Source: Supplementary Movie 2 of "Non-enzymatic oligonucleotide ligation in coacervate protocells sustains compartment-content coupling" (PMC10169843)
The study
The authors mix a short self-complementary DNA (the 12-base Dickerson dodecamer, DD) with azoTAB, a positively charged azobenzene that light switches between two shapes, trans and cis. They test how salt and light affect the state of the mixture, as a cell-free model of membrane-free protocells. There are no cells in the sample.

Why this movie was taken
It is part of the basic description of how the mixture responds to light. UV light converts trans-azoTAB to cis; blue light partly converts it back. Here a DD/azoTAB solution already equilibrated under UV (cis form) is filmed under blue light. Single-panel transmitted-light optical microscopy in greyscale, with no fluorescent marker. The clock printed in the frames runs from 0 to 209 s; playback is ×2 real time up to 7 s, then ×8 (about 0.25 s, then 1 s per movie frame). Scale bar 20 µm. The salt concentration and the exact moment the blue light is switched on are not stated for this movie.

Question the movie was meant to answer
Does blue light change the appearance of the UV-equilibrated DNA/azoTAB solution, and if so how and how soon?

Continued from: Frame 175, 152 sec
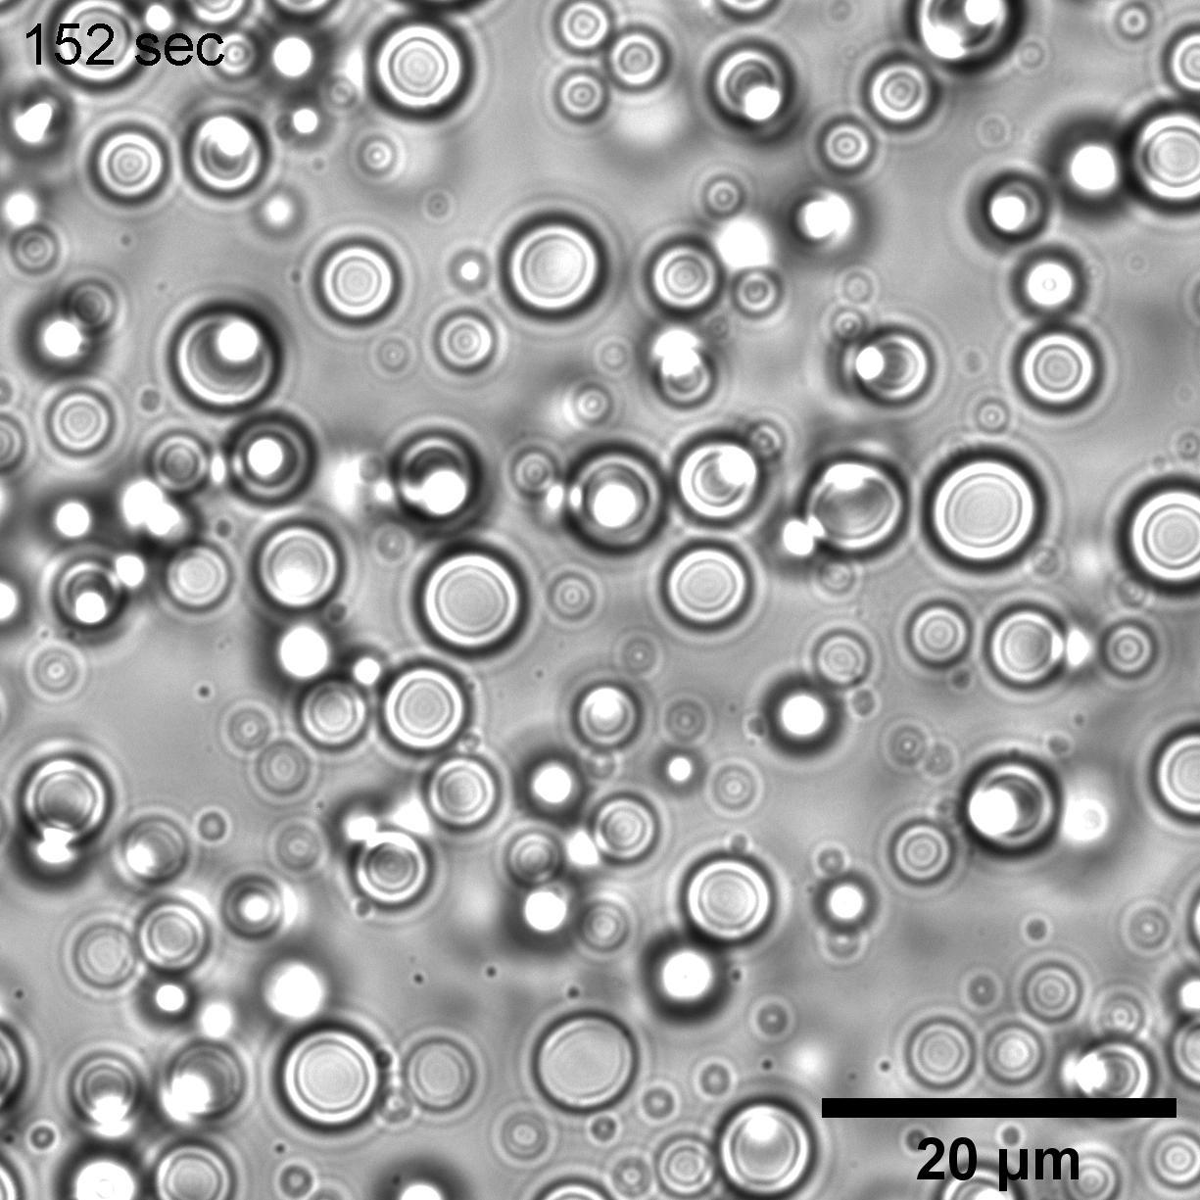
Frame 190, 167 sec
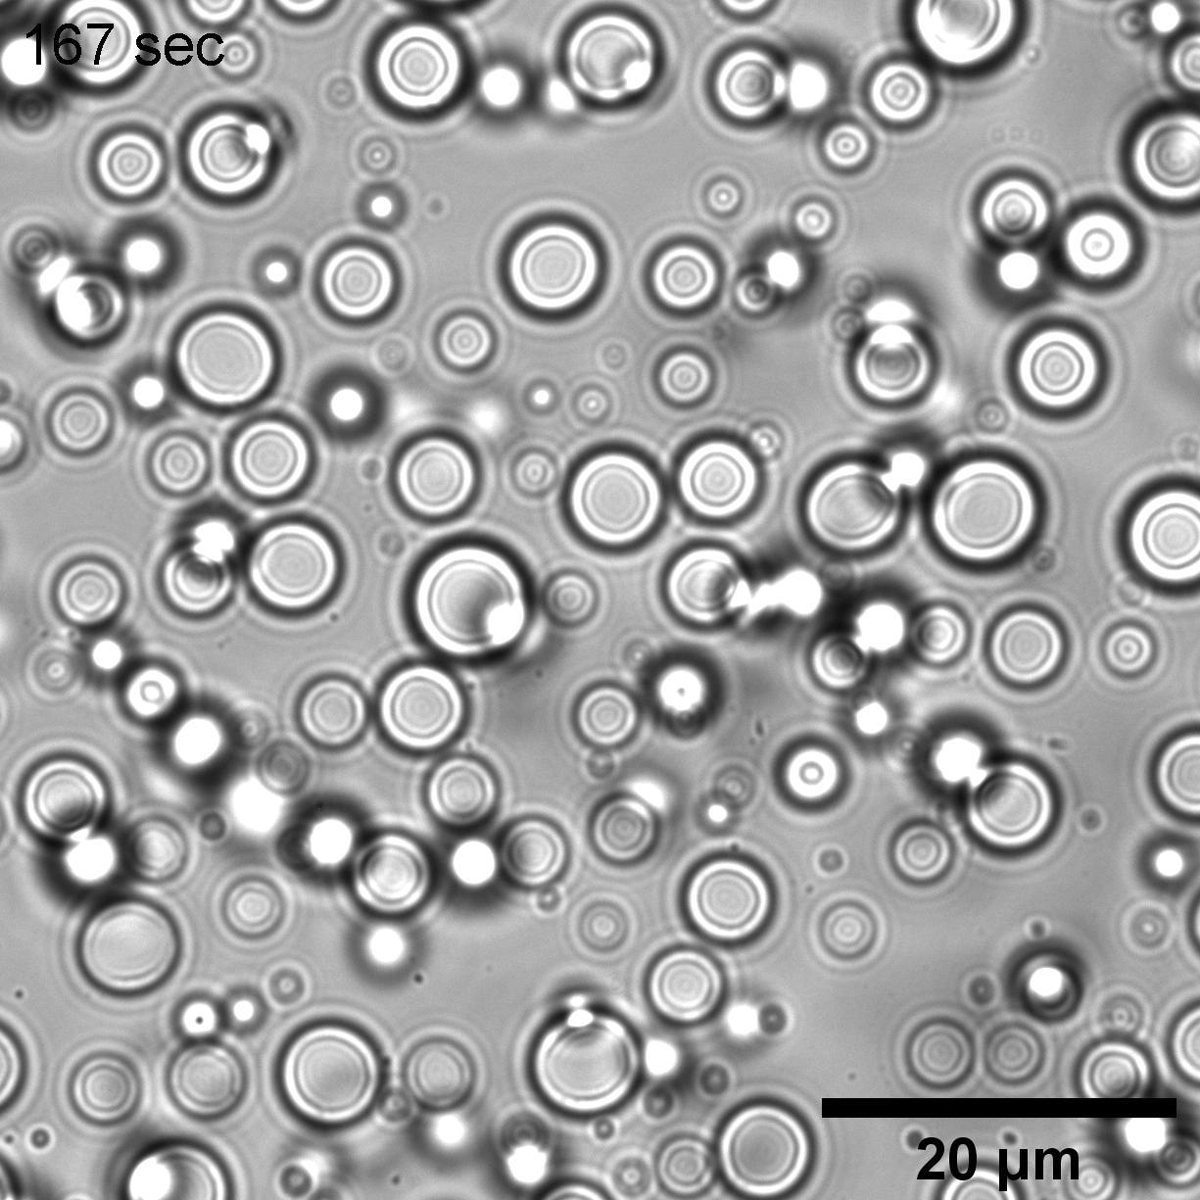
Free DNA/azoTAB droplets now extend the surface layer by landing on open glass as well as by fusing. One near 4 µm drifts only slightly and keeps the bright, lens-like centre of a droplet not yet on the glass; then, between 158 and 159 s, it abruptly takes the ringed, in-focus look of an attached droplet and stays put. This supports settling followed by sudden wetting of the glass after several seconds of hovering. At least two others hover with the same lens-like centre at 167 s, so they have probably not yet touched down.

Attached clusters still collapse. Two neighbours, about 3.5 and 4 µm wide, become one of roughly 5 µm between 163 and 164 s, near their middle; a free droplet beside them vanishes too, and could supply the extra volume. By 167 s a trio near 3 µm each has become one about 5 µm wide, more than the three alone should give.

Overlap predicts capture less well than I implied: at least four attached droplets lose their overlying free droplets yet barely change size, so those probably drifted away, separated by height or undrained water. Fewer strongly blurred droplets remain above, so the supply may be running down.

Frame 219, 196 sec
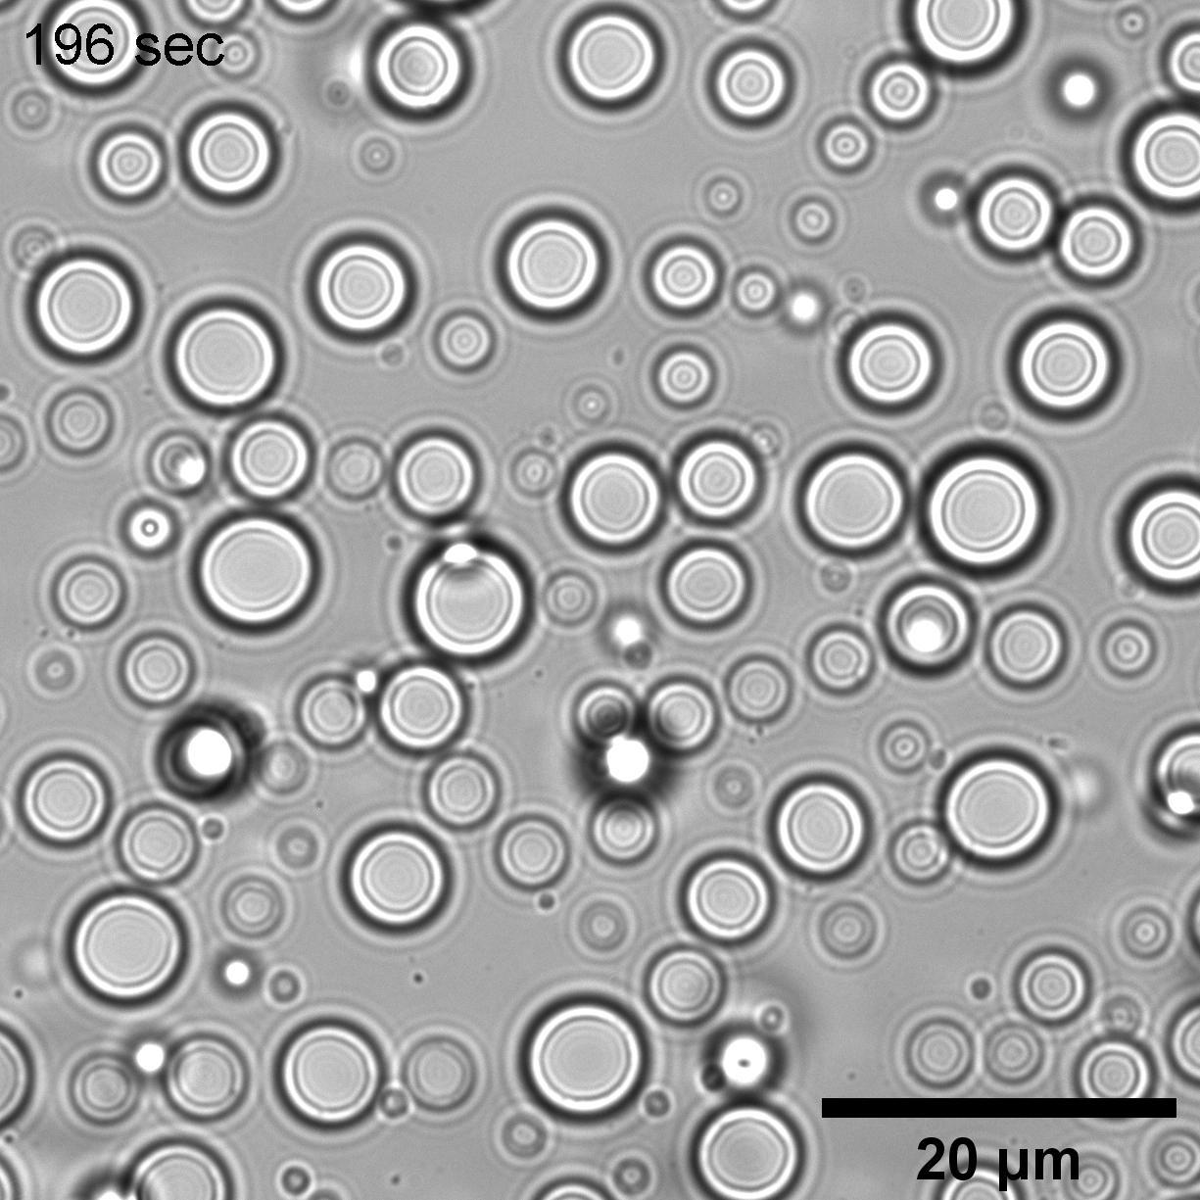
The solution above the glass is running out of free DNA/azoTAB droplets, so the attached layer is losing its main source of growth. Free droplets fall to roughly half or fewer, some landing and others fusing. One settles onto open glass by 177 s, near 3 µm wide; a second sits beside it at 182 s, and by 186 s a single droplet of about 5 µm holds nearly the first one's place. Attached neighbours roughly 4 and 5 µm wide also become one of about 6.3 µm by 172 s, more than the pair alone should give, so free droplets probably contributed.

Many close neighbours stay separate, including a droplet that landed beside another by 172 s, so proximity on glass does not ensure fusion. Small droplets of about 1-2.5 µm persist almost unchanged, even beside one near 6 µm. Molecular transfer is therefore probably slow on this timescale, and coalescence dominates the coarsening.

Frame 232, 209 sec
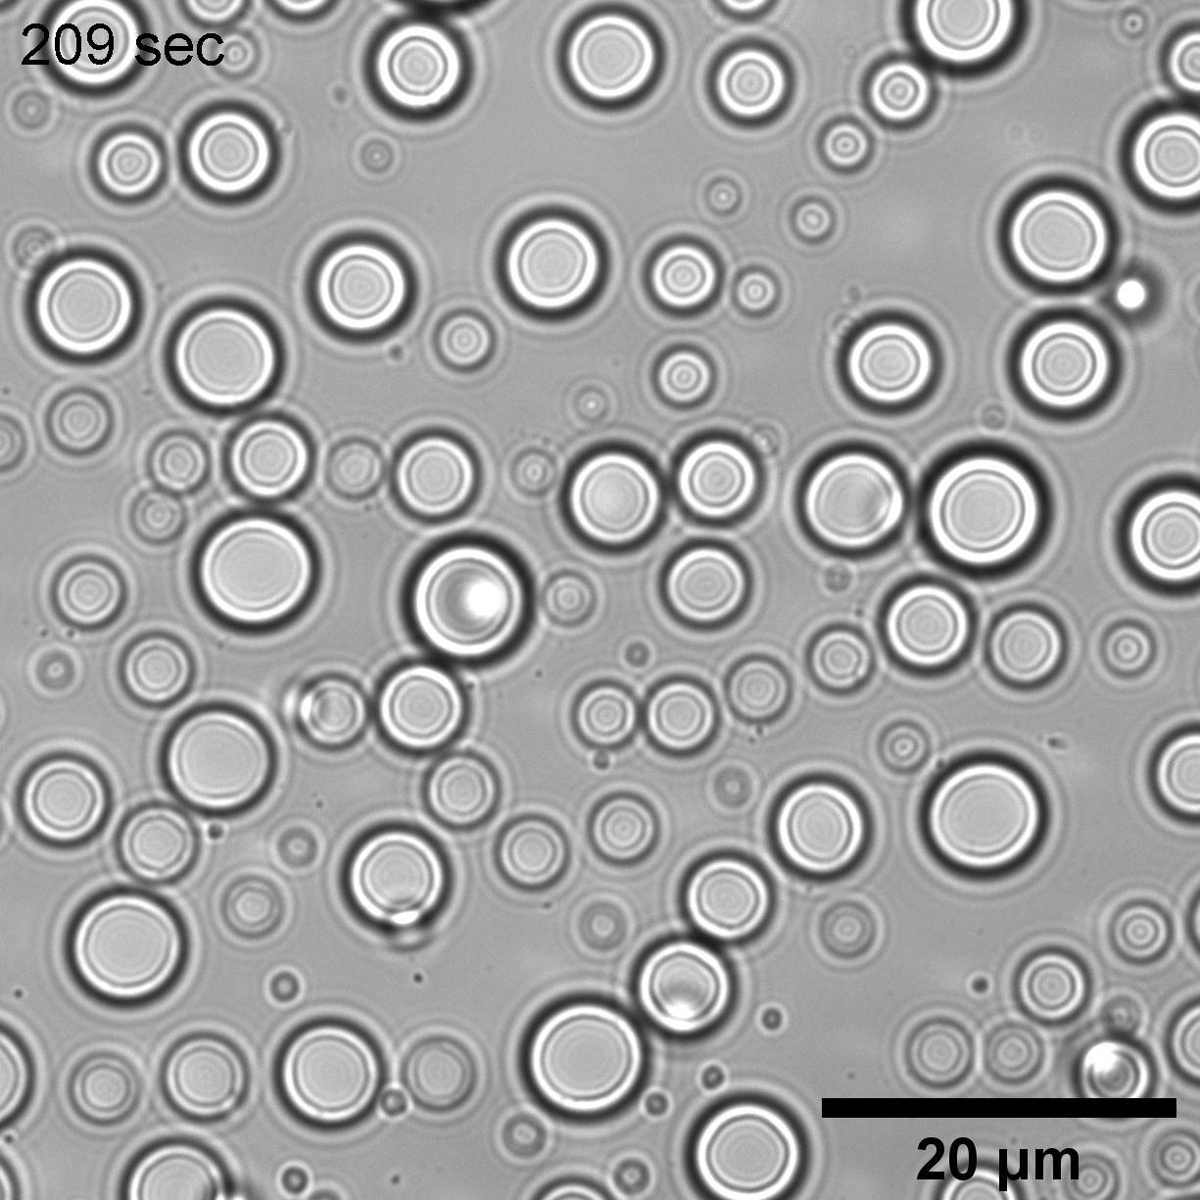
The attached DNA/azoTAB layer uses up much of the remaining free dense phase, and flow along the glass now helps deliver it. Several free droplets move the same way at roughly 1-1.5 µm/s, too directed for Brownian motion. One travels about 10 µm past attached droplets without fusing, then vanishes by 207 s as another attached droplet widens from about 4.2 to 5.2 µm. Another large free droplet is taken up between 196 and 197 s, when the attached droplet beneath it widens from about 4 to 5.4 µm.

Attached neighbours also fuse directly. Two of about 4 µm, nearly touching for almost 30 s, become one midway between them from 196 to 197 s; a small free droplet beside them vanishes too, and could explain why the product exceeds the pair's volume. By 205 s a droplet near 6 µm and its neighbour of about 3.1 µm become one about 6.2 µm wide, shifted slightly toward the smaller, as volume-conserving fusion of just these two predicts. A free droplet that had drifted across the larger one was not consumed: it continues downstream and passes further attached droplets.

Many touching pairs and small attached droplets remain unchanged, so coarsening is slowing but unfinished. Blue light thus turned an almost clear solution into condensed, probably liquid droplets that show no redissolution through 209 s; later growth mainly redistributed that phase.

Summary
The mixture contains short DNA duplexes, whose phosphates bind the azoTAB cation; light changes the shape of the azoTAB tail. Returning part of the cis pool to trans probably strengthens binding and stacking enough to condense both molecules, though the movie does not show these molecular steps. At 0 s the solution is nearly clear apart from sparse specks. By the 1 s mark, tiny domains appear across the whole field in about one 0.25 s step. They coarsen quickly to round droplets, mostly 1-2 µm wide by 43 s, while their number halves between 14 and 43 s, probably by Brownian collision. From about 67 s a layer attached to a surface, probably the glass floor, becomes clear as the focus reaches it. Between roughly 78 and 200 s that layer grows in abrupt steps, by capturing free droplets and fusing neighbours, and from about 158 s also by new arrivals on open glass. By 209 s few free droplets remain, and the largest attached ones are about 6 µm wide; at 257 s the layer is still there and free droplets are gone. Rounding within about 1 s of fusion indicates a liquid, coacervate-like phase.

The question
Yes, the appearance changes: the almost clear UV-equilibrated solution becomes a suspension of liquid droplets. The movie answers "whether" and "how" clearly. Frames at 0 and 1 s show the onset, 43 s the droplets, 119-152 s fusion and capture, and 209 s the persistent layer. "How soon" is answered only partly: condensation is visible by the clock's 1 s mark, but the moment of light switch-on is unstated, so the true delay is unknown. A small even brightening one step before onset might mark switch-on, but its cause is not identified. Blue light as the cause rests on the stated illumination, since no unlit, UV-only or azoTAB-free control appears here. Droplet composition and the cis-to-trans change are inferred. Reversibility is not tested here, although a companion movie of the study shows trans droplets dissolving under UV within about 1 s.

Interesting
1. Many attached droplets touch or nearly touch for tens of seconds without fusing, while others merge within a second; one pair did both, fusing after almost 30 s side by side. Surface charge, an undrained water film or contact-line pinning could hold them apart. The persistence is clear, the cause uncertain. Varying salt and glass coating while timing contacts, with side-view confocal imaging to confirm true contact, would separate these.

2. Small attached droplets of about 1-2.5 µm survive beside ones near 6 µm, and several barely change size through 257 s. Molecular transfer between droplets is therefore probably slow, perhaps because little DNA stays dissolved, which would help protocell-like compartments keep their contents. I am moderately sure. Tracking isolated droplets for hours and measuring DNA exchange by FRAP would test it.

3. Condensation begins across the field without a front, suggesting that the whole volume crosses the phase boundary together. Spinodal decomposition or dense nucleation would both fit; I cannot choose. Millisecond imaging or time-resolved scattering at graded blue-light doses could distinguish them and reveal any threshold.

